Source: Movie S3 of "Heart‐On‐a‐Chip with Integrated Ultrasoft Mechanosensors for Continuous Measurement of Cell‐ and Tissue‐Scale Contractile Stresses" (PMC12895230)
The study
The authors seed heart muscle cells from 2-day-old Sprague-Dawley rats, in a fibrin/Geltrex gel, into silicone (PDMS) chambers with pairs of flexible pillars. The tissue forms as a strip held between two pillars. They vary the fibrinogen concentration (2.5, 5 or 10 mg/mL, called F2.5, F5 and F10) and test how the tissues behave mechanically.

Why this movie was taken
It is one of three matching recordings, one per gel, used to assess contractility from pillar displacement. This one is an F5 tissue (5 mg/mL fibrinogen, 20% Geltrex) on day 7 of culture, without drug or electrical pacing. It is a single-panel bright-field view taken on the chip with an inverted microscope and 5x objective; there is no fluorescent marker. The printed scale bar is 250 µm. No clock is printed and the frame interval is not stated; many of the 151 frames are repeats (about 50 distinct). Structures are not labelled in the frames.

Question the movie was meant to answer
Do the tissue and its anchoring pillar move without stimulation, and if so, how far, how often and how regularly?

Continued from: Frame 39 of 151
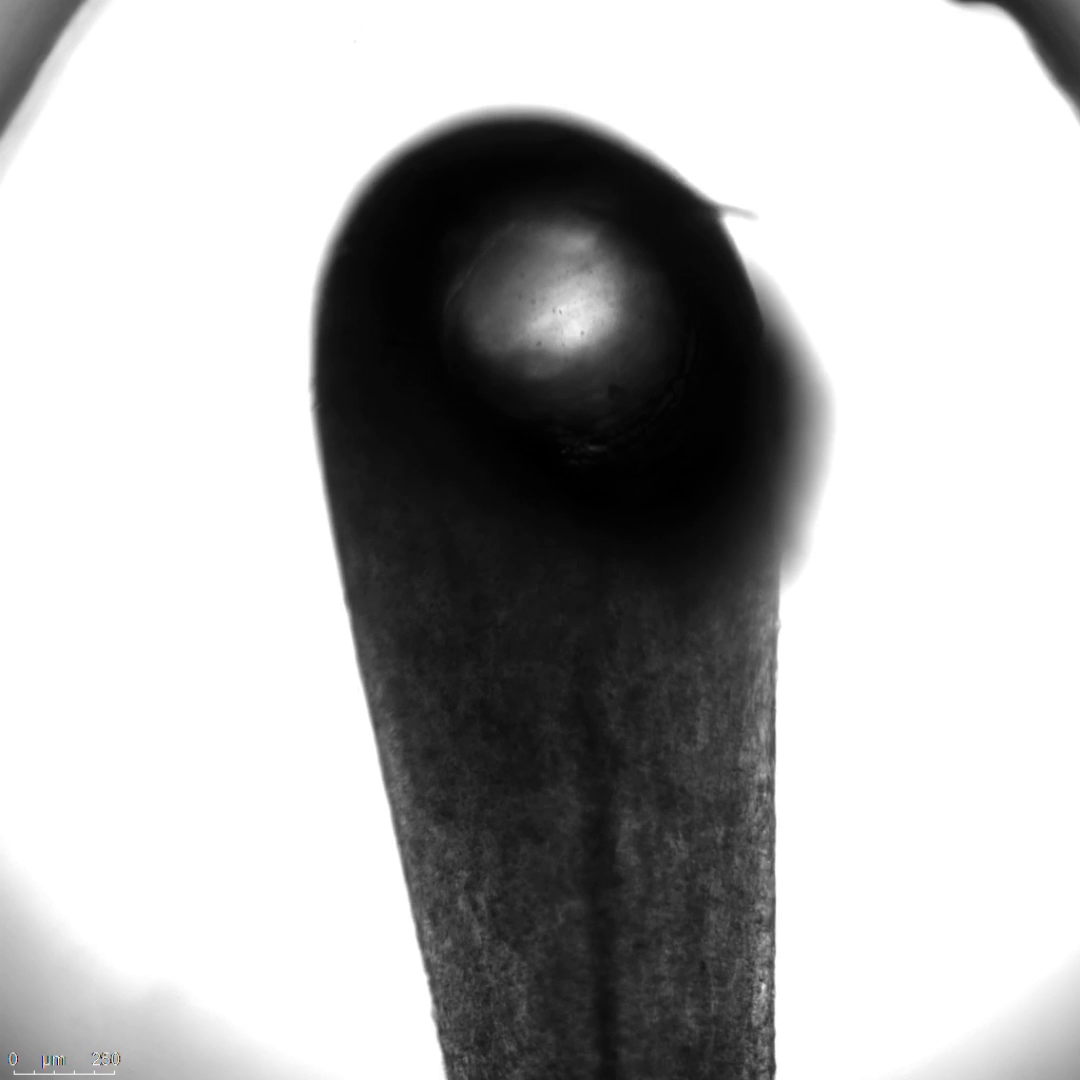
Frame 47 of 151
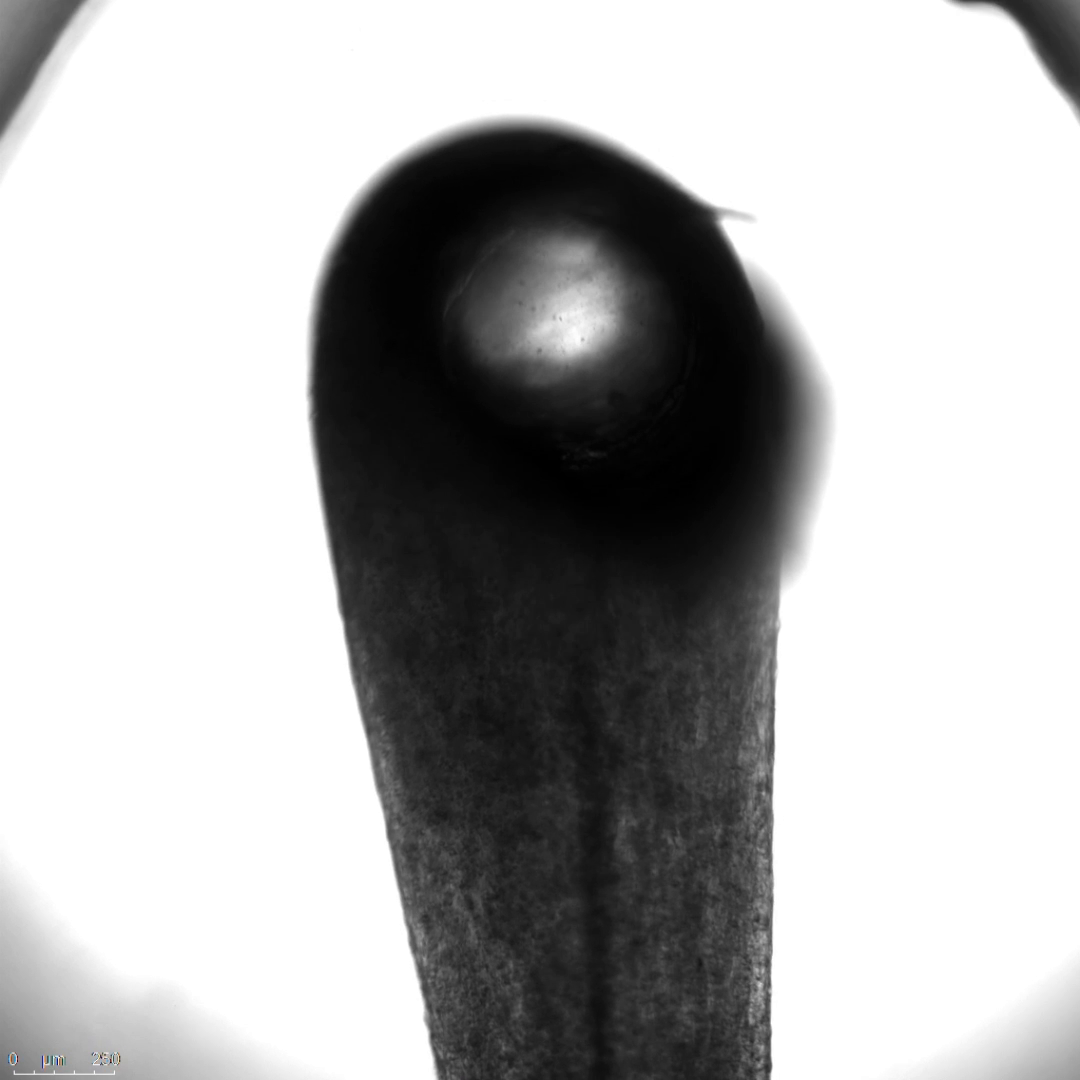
The strip has finished its third relaxation, rested, and launched a fourth unpaced contraction. By frame 42 the head's tip and the pillar had recoiled another 13–14 µm, and both held nearly still through frame 43, so elastic recoil had run its course.

The sloping flank starts to swing outward lower down by frame 44, when the tip has moved only about 5 µm and the pillar about 2 µm. Lengthwise pull then builds, with the largest step between frames 46 and 47 bringing the tip to roughly 41 µm from diastole and the pillar to about 32 µm. The shoulder spike moves much less than the tip, about 16 µm. The lower strip again begins to slide away from the head only during that last step. The swing-then-shorten order thus recurs, fitting a stable oblique load or activation route. Calcium-activated cross-bridges are presumably still accumulating, and the peak has not appeared.

Main shortening at frames 22, 34 and 47, and onset near frame 44, keep the intervals near 12–13 frames. Four successive onsets make a regular intrinsic pacemaker more convincing.

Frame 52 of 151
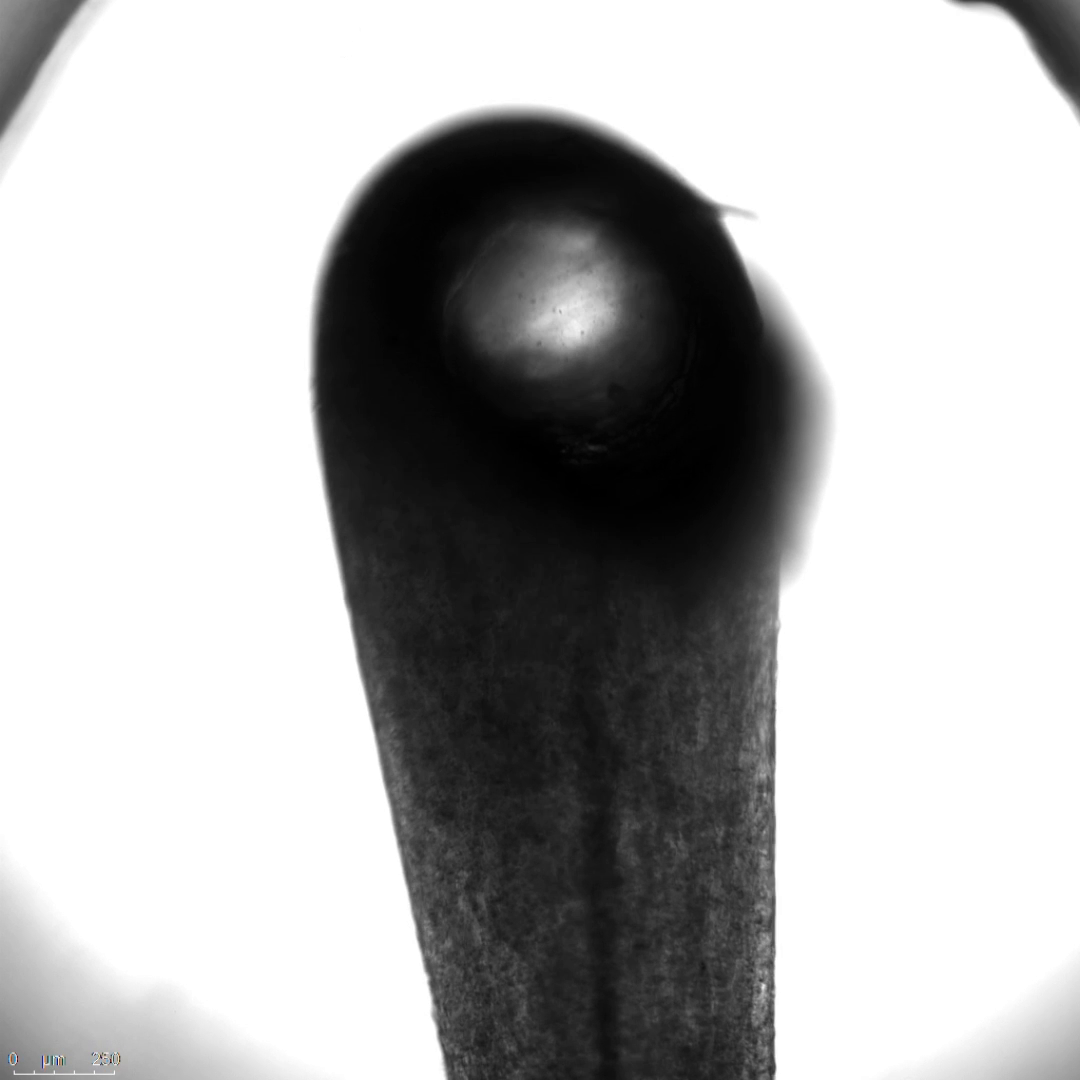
The strip has completed its fourth unpaced contraction and is about two-thirds of the way through relaxing, so the pillar is springing back. The head and the pillar's specks move a further 10 µm toward the strip by frame 48, hold near their peak through frame 49, then reverse. By frame 52 the pillar has recoiled about 29 µm and the head's tip about 36 µm. The tip again reaches about 50 µm and the pillar about 42 µm. Force should be judged from the pillar, because the tissue at the tip moves further than its anchor.

The lower sloping flank moves inward by about 20 µm and the straighter edge outward by much less, repeating the swing with thinning.

Peaks near frames 12, 23–24, 36 and 48 keep intervals at about 12 frames with no clear loss of amplitude. One stable pacemaker region and near-complete calcium recovery between beats would probably explain this, though neither can be seen here.

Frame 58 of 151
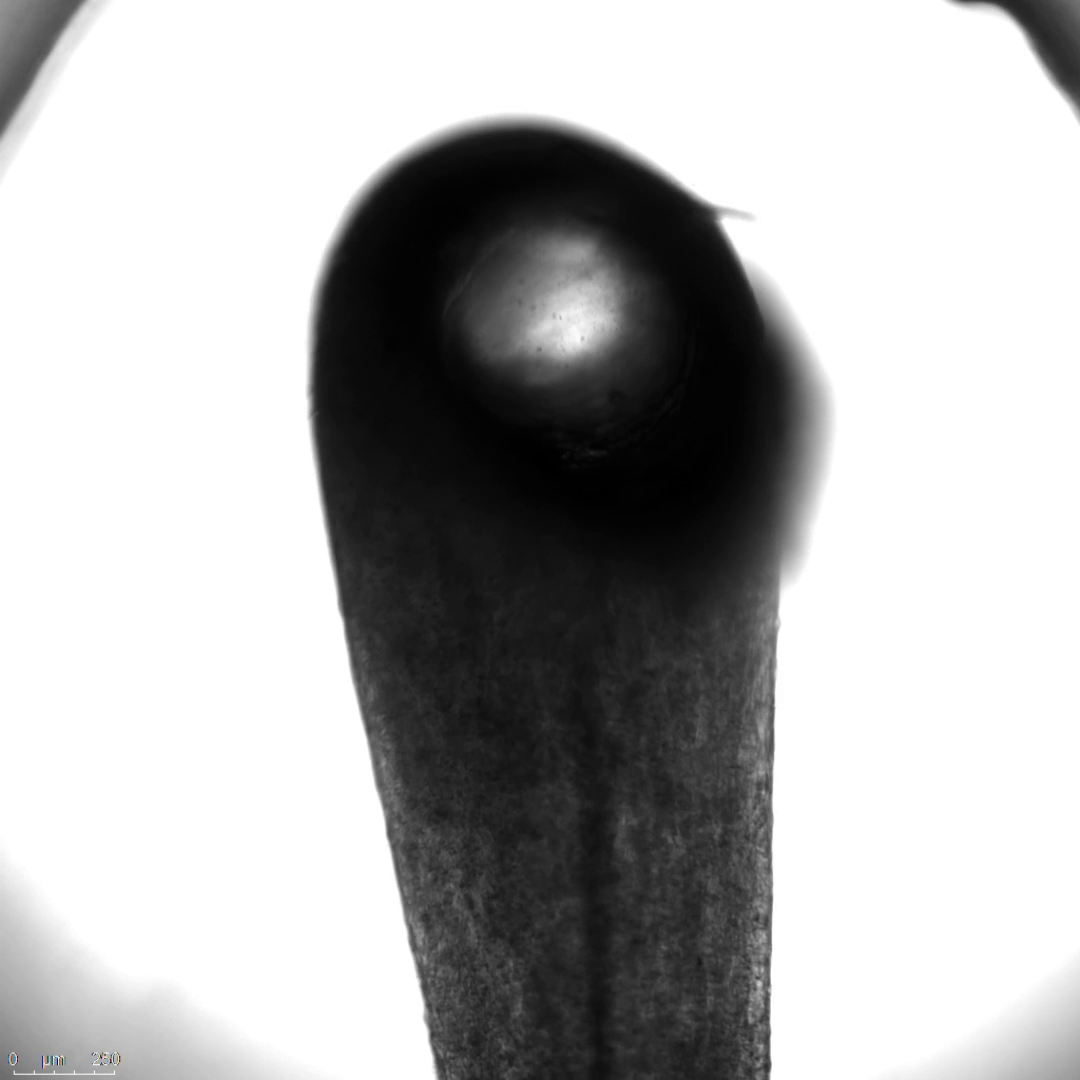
The strip has completed its fourth relaxation, rested briefly and begun a fifth unpaced contraction. The head's tip recoils another 10 µm or so by frame 53 and about 4 µm more by frame 54, so the pillar has returned to its diastolic position. By frame 56 the lower sloping flank is beginning to swing outward, with little pull on the head. Frames 57 and 58 then bring the tip roughly 37 µm and the pillar about 29 µm from diastole. The peak has not been reached.

Lower down, the sloping flank moves outward by about 20 µm while the straighter edge dips inward and returns, so the strip widens by about 20 µm as it swings, as expected when sarcomeres shorten at nearly constant volume. The recurring sequence still fits a fixed oblique load or repeated activation route.

A similar loading phase came at frame 47, making this interval about 11–11.5 frames, against 12–12.5 before. The rest between beats shows one real image fewer than usual, while the relaxation before it looks unchanged. The pacemaker may have fired about 7% early, or the recording may have lost one image; the regular repeats alone do not explain it. The rhythm still looks nearly steady.

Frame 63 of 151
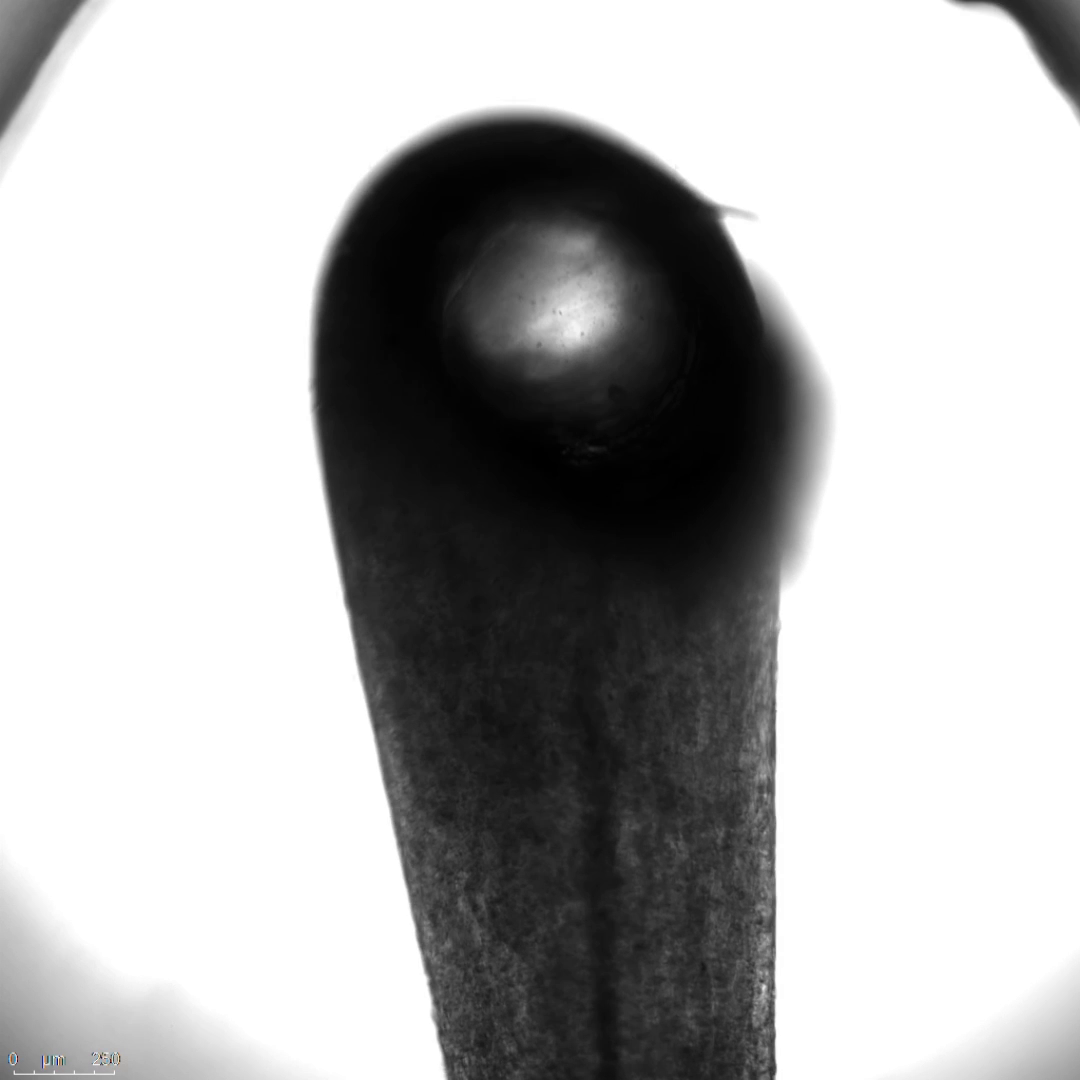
The strip has completed its fifth unpaced contraction and is well into relaxation, so the bent pillar is springing back. The head and the pillar's specks move about another 12–13 µm toward the strip by frame 59, stay near peak through frame 61, then reverse. By frame 63 the head's tip has recoiled about 33 µm and the pillar about 26 µm. Peak travel is again about 50 µm for the tip and 42 µm for the pillar, without visible fatigue.

The lower strip makes the first small part of its swing toward its straighter edge by frame 61, while the pillar is still at full deflection. This repeats the third beat's early swing, strengthening the idea that part of the tissue releases before net force falls, though oblique pull from the unseen end remains possible. By frame 63 the sloping flank has moved inward by about 20 µm, far more than the straighter edge has moved outward, so the strip also thins.

The peak near frames 59–61 follows the last by about 12 frames, so the rhythm remains nearly steady, with this beat arriving slightly early.

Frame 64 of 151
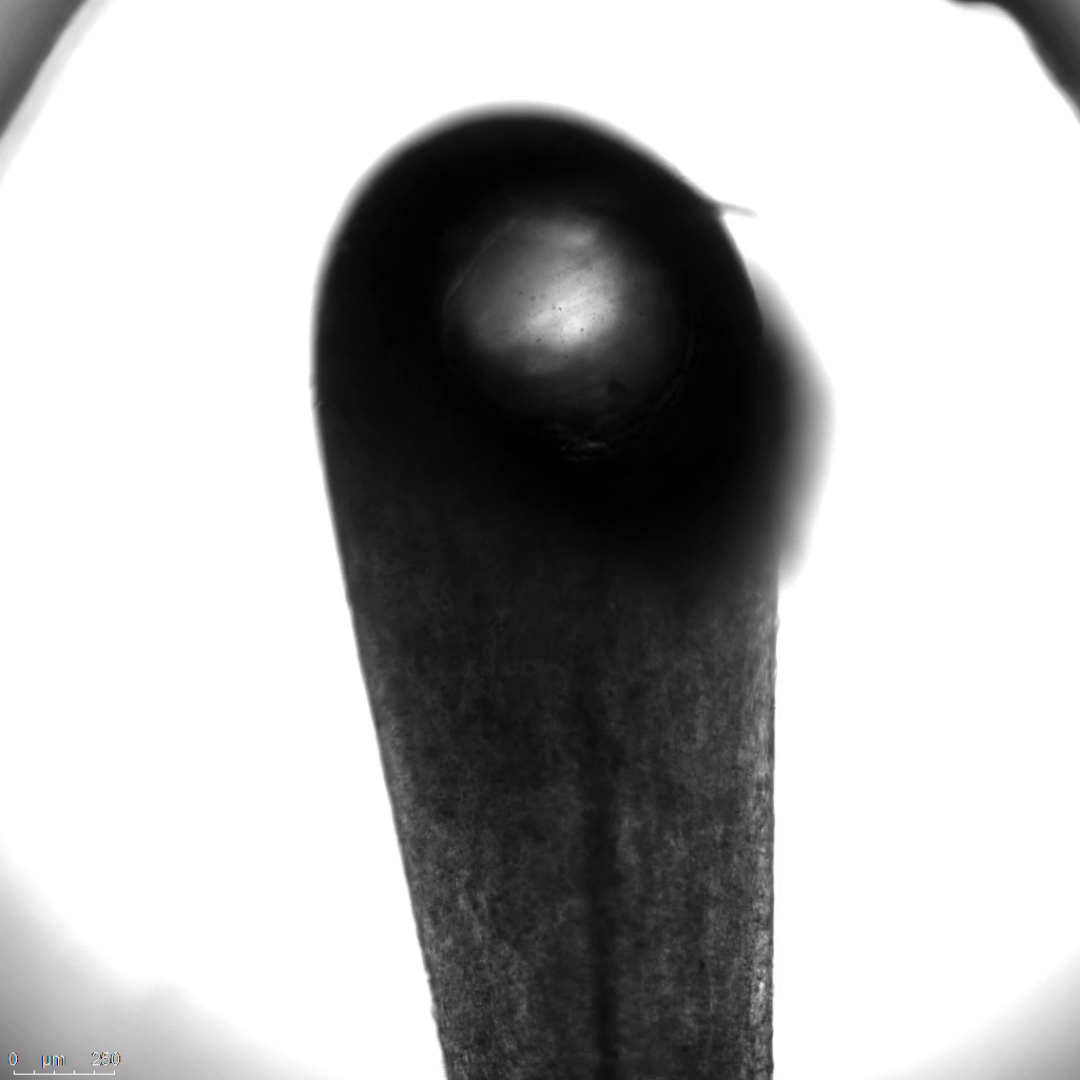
The strip is in late relaxation of its fifth unpaced beat, and the pillar is giving back most of its remaining deflection. The head's tip, the pillar's specks and the fragments beneath them all move about 11–12 µm further from the strip. That brings recovery to roughly 45 of the tip's 50 µm and 37 of the pillar's 42 µm, so a little recoil remains.

The straighter edge moves inward by about 5 µm while the lower sloping flank and midline stay almost still. The swing has thus given way to lengthening with slight thinning, in the same order as in earlier beats. The shoulder spike moves only about half as far as the tip, so the head still turns slightly. Residual cross-bridges are presumably detaching as calcium falls, letting the pillar and matrix stretch the myocytes back out.

The fourth beat reached a similar phase near frame 53, about 11 frames ago, matching the latest loading interval. This slight shortening from 12–13 frames could be a beat that fired early or one image lost from the recording.

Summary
Neonatal rat heart muscle cells have compacted the fibrin/Geltrex gel into a taut strip around a flexible pillar, and they contract it without pacing. Presumably, pacemaker-like myocytes excite their neighbours through gap junctions, calcium activates cross-bridges, and the strip bends the pillar. As calcium falls, the pillar's elasticity stretches the muscle back.

The movie opens with the strip relaxing, then shows twelve further contractions through frame 151. The first five peak near frames 12, 23–24, 36, 48 and 59–61, and the rest follow the same pattern to a last peak near frame 148. In each of the first five, the lower strip swings toward its sloping flank before most of the pull on the pillar. The strip near the pillar then shortens and widens by roughly 30 µm (about 3–4%), the lower strip slides away from the head about one real image later, and the tissue briefly holds its peak. In relaxation the strip swings back first, the pillar recoils, and the lower strip slides back last. Short rests at the same diastolic position separate the beats. Real times are unavailable because the frame interval is unknown.

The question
Yes: tissue and pillar move together without stimulation while the chamber wall stays still. The pillar travels about 42 µm per beat and the head's tip about 50 µm. Frames 6, 12 and 18 show rest, peak and rest; frames 31, 36 and 43 repeat this. The pillar's travel is steady, drifting only from about 44 to 41 µm over the movie, and it returns to the same rest position, so there is little fatigue.

Every fifth frame repeats the one before, leaving about 120 distinct images. Beats recur every 10.0 ± 0.3 distinct images (about 12.5 movie frames), so the rhythm is regular. The largest exception is the fifth beat, about 7% early, which could be an early firing or a lost image. In the matching F10 movie, by contrast, the pillar makes four twitches and then stays still for the last 60 or so frames, so a steady rhythm is not a given. Rat heart strips in other work alternate bursts of about 4 Hz with rests of tens of seconds (PMC4160570, PMC8828044), so this clip may lie within one active period. It cannot give a rate in hertz, and force would also need the pillar's stiffness; only one end is visible.

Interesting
First, the parts of the strip do not move together. In every beat measured, the sideways swing leads the pillar and the lower strip's lengthwise slide trails it, each by roughly one real image, in both contraction and relaxation. A contraction that starts near this pillar and reaches the unseen end later would do this, but so could an oblique anchor or viscous lag. I am confident of the order, not the cause. In human heart strips paced at one end, calcium crosses the strip in about 50 ms, yet the two posts still move together (PMC8828044), so pillar motion alone would miss such a wave. Voltage or calcium mapping while viewing both pillars, with pacing from alternate ends, could separate these.

Second, the tip moves further than the pillar (about 50 against 42 µm), and the shoulder spike only about 26 µm. The head may turn, deform or slip on its anchor, so tracking the tissue edge could overestimate force by about a fifth. I am fairly confident of the difference, which does not depend on where the edge is drawn. Beads in both tissue and pillar would test its cause.

Third, a persistent dark midline runs along the strip. It could be a fold, a dense cell seam or a poorly oxygenated core. I am unsure, as bright field shows only opacity. Cross-sections stained for actinin, collagen, hypoxia and cell death would distinguish these.

